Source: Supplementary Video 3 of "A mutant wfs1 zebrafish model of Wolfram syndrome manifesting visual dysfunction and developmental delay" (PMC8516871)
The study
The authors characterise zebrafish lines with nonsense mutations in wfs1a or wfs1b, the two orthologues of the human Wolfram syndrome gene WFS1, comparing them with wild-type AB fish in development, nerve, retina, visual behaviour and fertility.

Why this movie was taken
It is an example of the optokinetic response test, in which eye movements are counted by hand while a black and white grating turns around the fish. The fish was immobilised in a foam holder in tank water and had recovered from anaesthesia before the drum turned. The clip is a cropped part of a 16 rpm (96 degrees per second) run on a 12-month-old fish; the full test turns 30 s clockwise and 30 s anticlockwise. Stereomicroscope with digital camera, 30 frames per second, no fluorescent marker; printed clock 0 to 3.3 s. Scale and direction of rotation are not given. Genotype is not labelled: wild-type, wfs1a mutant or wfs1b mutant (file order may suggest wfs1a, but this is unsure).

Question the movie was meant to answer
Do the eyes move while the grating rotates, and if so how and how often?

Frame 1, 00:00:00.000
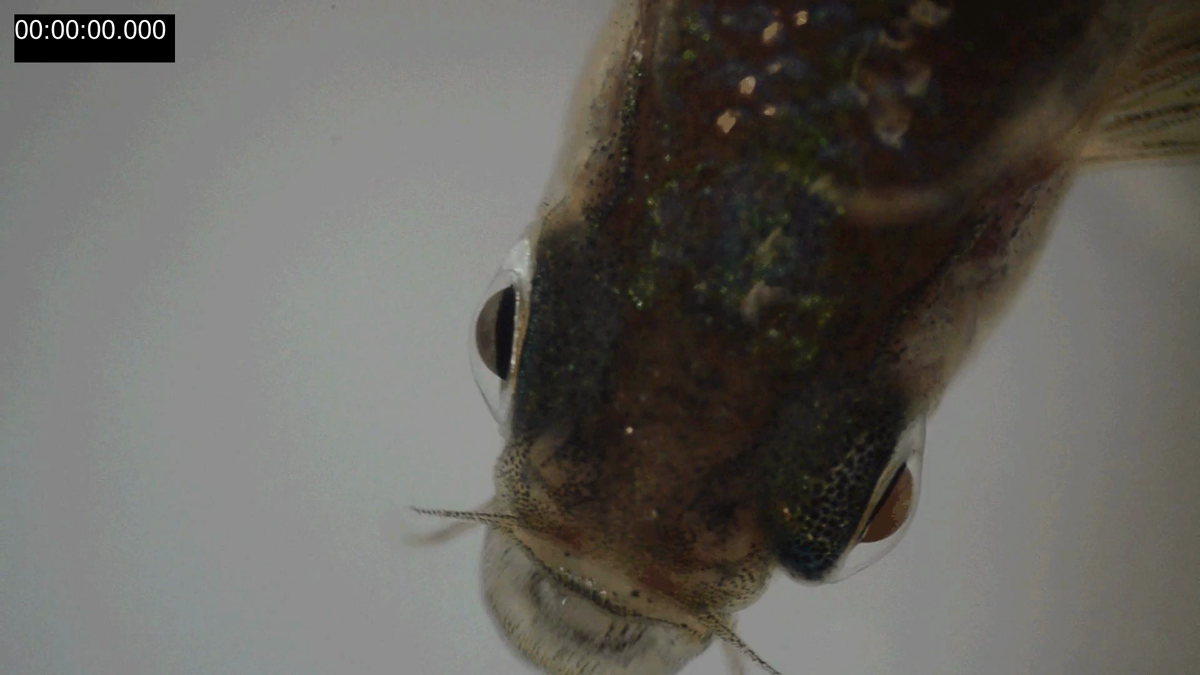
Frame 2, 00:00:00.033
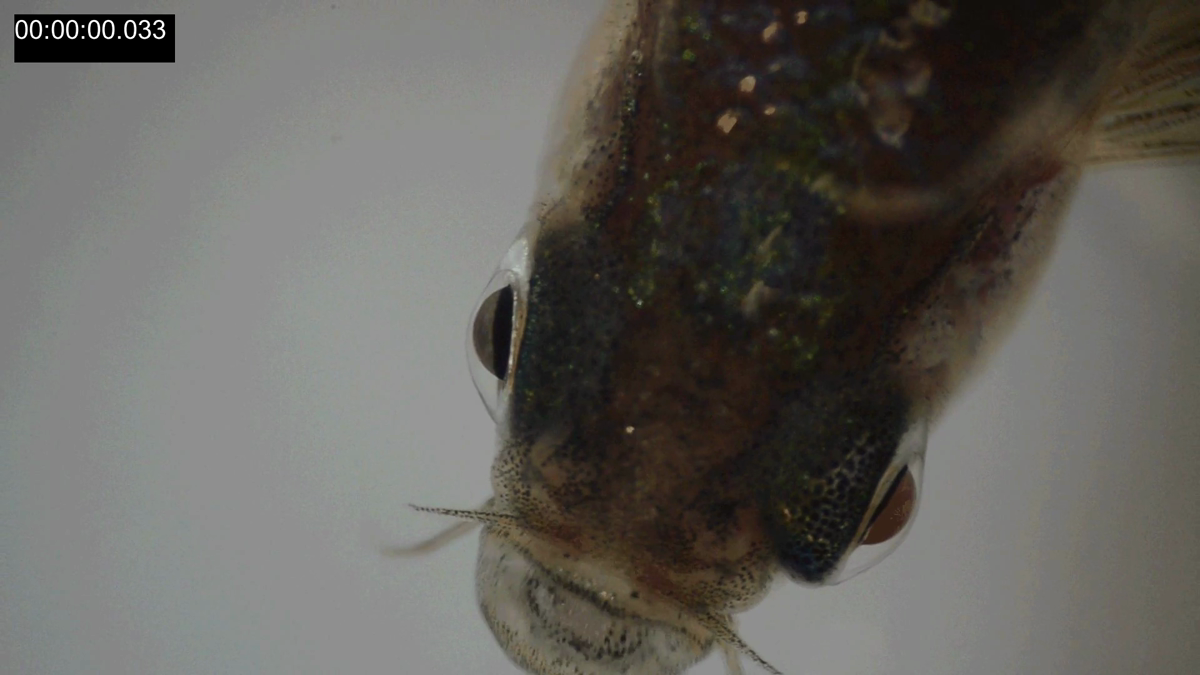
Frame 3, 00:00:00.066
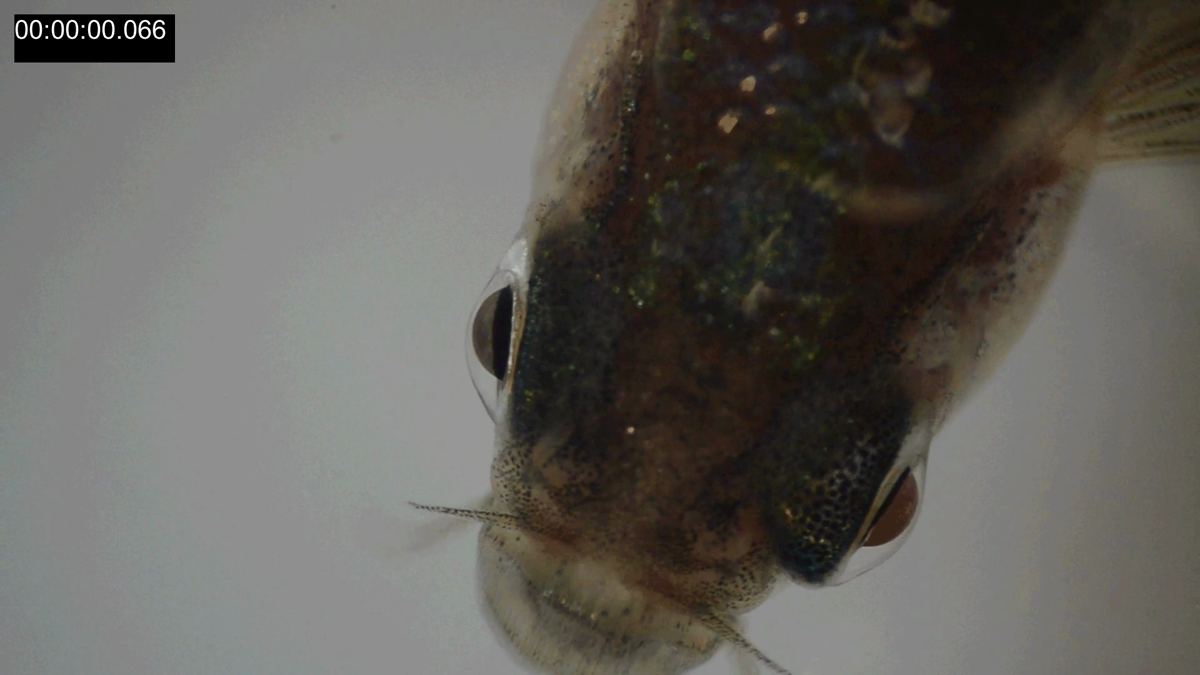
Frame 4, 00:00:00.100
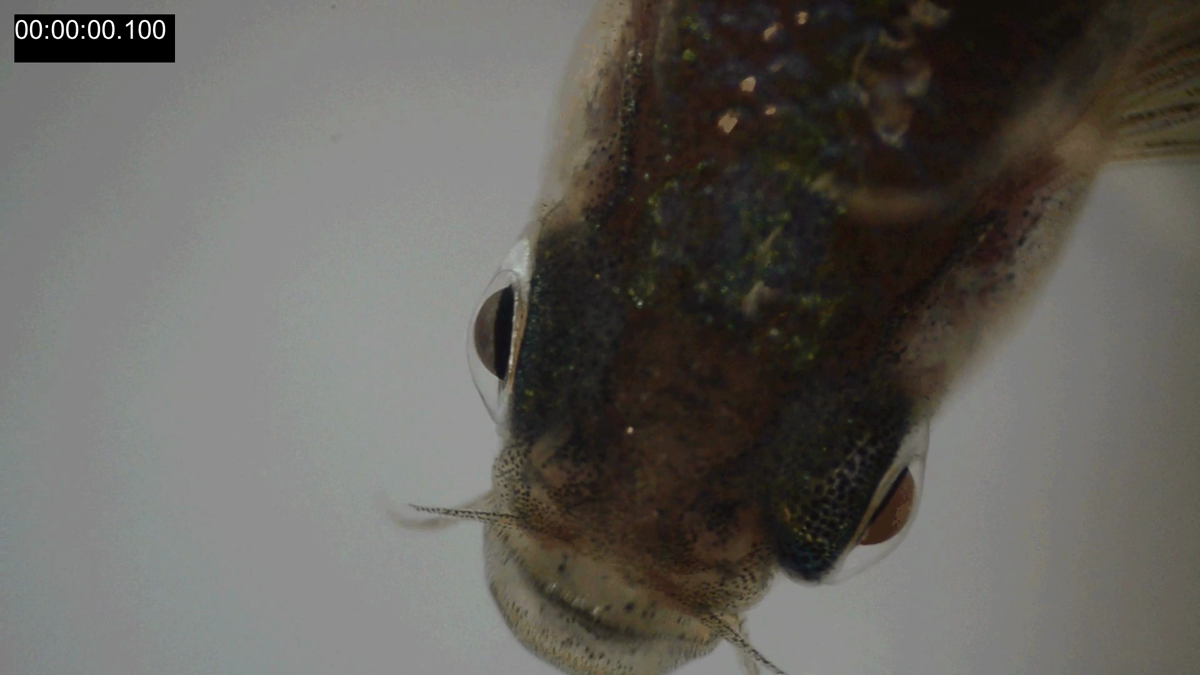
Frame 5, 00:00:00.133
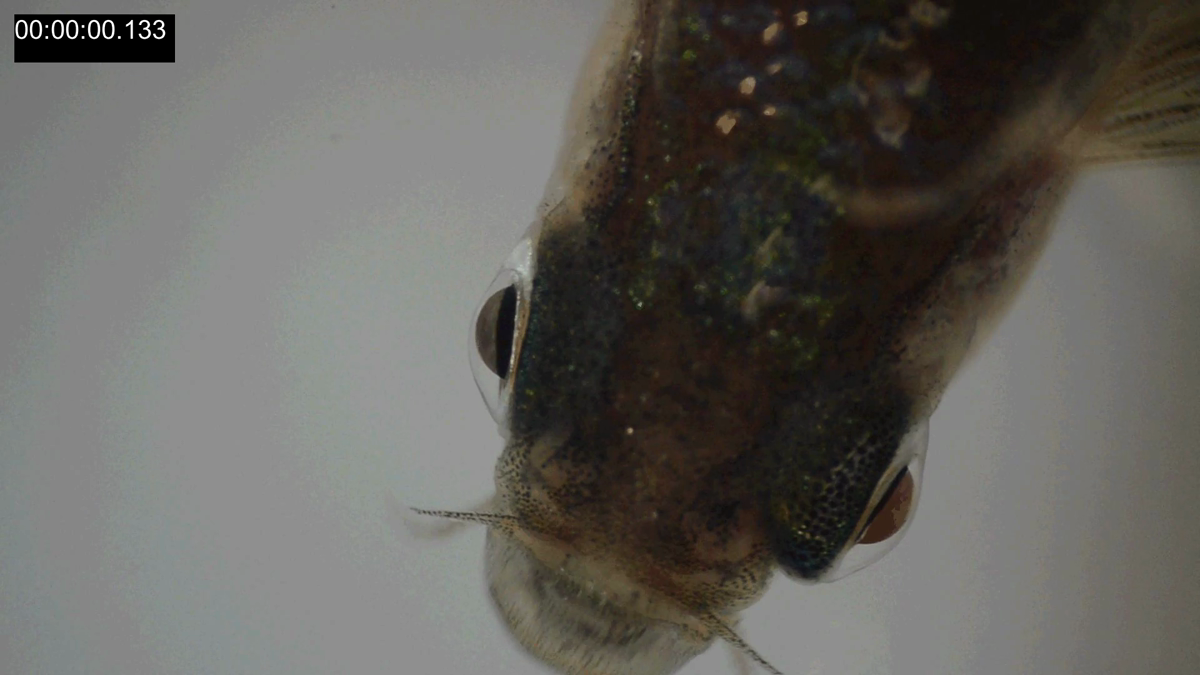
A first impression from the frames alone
Counting resets understates how much following differs between fish. The test is scored by counting eye movements. In this clip the eye on the pectoral-fin side follows at about 15 to 21 degrees per second with five resets. The notes give about 50 degrees per second or more with eight resets for one sibling clip, and about 7 to 8 with two for the other; neither clip is shown here. Across the two faster clips, slow-phase speed differs nearly threefold but reset count only 1.6-fold. By inference, the faster fish makes larger resets (about 20 degrees per cycle against about 11). A manual count would then mix reflex gain with saccade size, and could hide or distort a genotype effect.

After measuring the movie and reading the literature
Eye-reset counts track following speed only loosely
In one pair of adult zebrafish watching a turning striped drum, one fish's eyes followed about 3.5 to 4 times faster than the other's but reset only 1.6 times as often, because each reset was about twice as large; whether this affects comparisons between mutants and normal fish was not testable.

The needed test, many labelled fish scored for count, speed and reset size, cannot be run here. There are three unlabelled fish, each seen for 3.3 seconds, with 15 resets in all. The title's claim therefore holds for one pair only.

When stripes turn around a fish, its eyes follow slowly and then flick back. The study counted eye movements by hand. I tracked both eyes in all three clips with a method that recovered known in-plane rotations and visibly realigned the eyes.

The main clip has five resets, MOESM10 eight and MOESM12 two. Right-eye following speed is about 19, 67 and 9 degrees per second. Between main and MOESM10, speed differs 3.5-fold (right eye) to 4.1-fold (left eye), reset rate only 1.66-fold, because resets are 1.9 to 2.5 times larger. Bootstrap intervals for speed and rate do not overlap, and miscounting one reset in each clip would not remove the gap. A clock error would scale both alike. Tilt makes absolute angles uncertain, but both eyes agree.

The other pair does not support the title. Between main and MOESM12, count differs more (2.5-fold) than speed (1.5- to 2.2-fold), but one reset either way covers the difference, and reset sizes are not clearly different. Count order matches mean-speed order in all three fish, yet early left-eye speed reverses main and MOESM12.

Following also fades before each reset in the slower fish, in MOESM12 from about 20 to 3 degrees per second. I tested whether the fish differ in holding eye position: the dependence of speed on eye position was similar in all three, so no such difference is shown. A single average speed still hides this fading.

The arithmetic is certain: reset rate is following speed divided by reset size. What is seen is that reset size differs about twofold between two fish. Why it differs, and whether genotype matters, is untested. Fig. 4F-I plots only movements per minute; text passages and the full supplement text give no gain or reset size. Clip rates fit the plotted range, but groups overlap too much to name genotypes.

The principle is familiar. The nearest paper opened, PMC10446059, contrasts manual reset counts with velocity, gain and amplitude readouts in young zebrafish; PMC6910917 measures velocity and reset frequency separately. What remains is a small adult example measured in the same animals. It is a reason to re-score the full labelled recordings, not evidence that the wfs1b result is wrong.

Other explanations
1. Tracking or projection error (5%). Against: known rotations recovered, derotated frames align, both eyes agree. For: tilt differs between fish (left/right slope 0.67, 0.77, 0.92) and synthetic tests covered in-plane rotation only, so absolute angles may be scaled. A pure scale error would need to be about twofold in both eyes.
2. Playback or clock error (2%). It scales speed and count together, so cannot make the mismatch. Head oscillation (probably gill beating) 6.8, 5.3, 4.9 Hz; no exact duplicate frames.
3. Chance excerpt. For main versus MOESM10, unlikely within the clips (intervals above), but whether 3.3 s represents each fish is unknown. For main versus MOESM12, quite likely (about 50%).
4. A difference in leaky position holding between fish. Tested and not supported: the eccentricity slope is similar in all three, about -1.3 to -1.6 per s in main, -1.1 to -1.2 in MOESM10 and -1.3 to -1.6 in MOESM12, with overlapping or wide intervals. A similar leak with different drive would suffice; adaptation or falling drive is not excluded without darkness.
5. Genotype sets reset size: untestable, clips unlabelled.

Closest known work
Nearest: PMC10446059 (opened in passages): larval-juvenile zebrafish OKR by manual saccades per minute; notes that computerised methods instead give velocity, gain or amplitude, and sets its counts beside published gains. Same: count and gain as distinct readouts. Left as new: a within-animal measurement of both, in 3 adult fish, showing one clear dissociation through reset size.
PMC6910917 (opened): larvae; slow-phase velocity and quick-phase frequency measured separately, leaky integrator discussed. Differs: afternystagmus, no critique of counting.
PMC2818711 (opened): adult zebrafish drum; analyses eye angles and saccade numbers. Passages seen do not compare them.
PMC13091498 (opened): larvae; reset at maximum excursion, gain from slow phase.
PMC3441156 (opened): zebrafish mutant scored by slow-phase velocity with saccades removed.
PMC7618497 (opened): larval OKR fast phases as recentring saccades.

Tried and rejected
Genotype from reset rate: rejected, distributions overlap. Reset size predicted by preceding slow-phase speed within clips: -0.08 to -0.32, no support. A general 'count understates' rule: rejected; the second pair points the other way and is within one-event error. My earlier suggestion that counting exaggerates the slow pair: withdrawn for the same reason. A between-fish difference in position-holding leak: not supported. Count always preserves speed order: fails for early left-eye speed. Second template for MOESM10 right eye: poor fit. Nasal-temporal asymmetry as the cause of left/right differences: not used, tilt could explain it. Literature searches (titles and abstracts only) gave no direct per-fish count-versus-gain test in adult zebrafish.

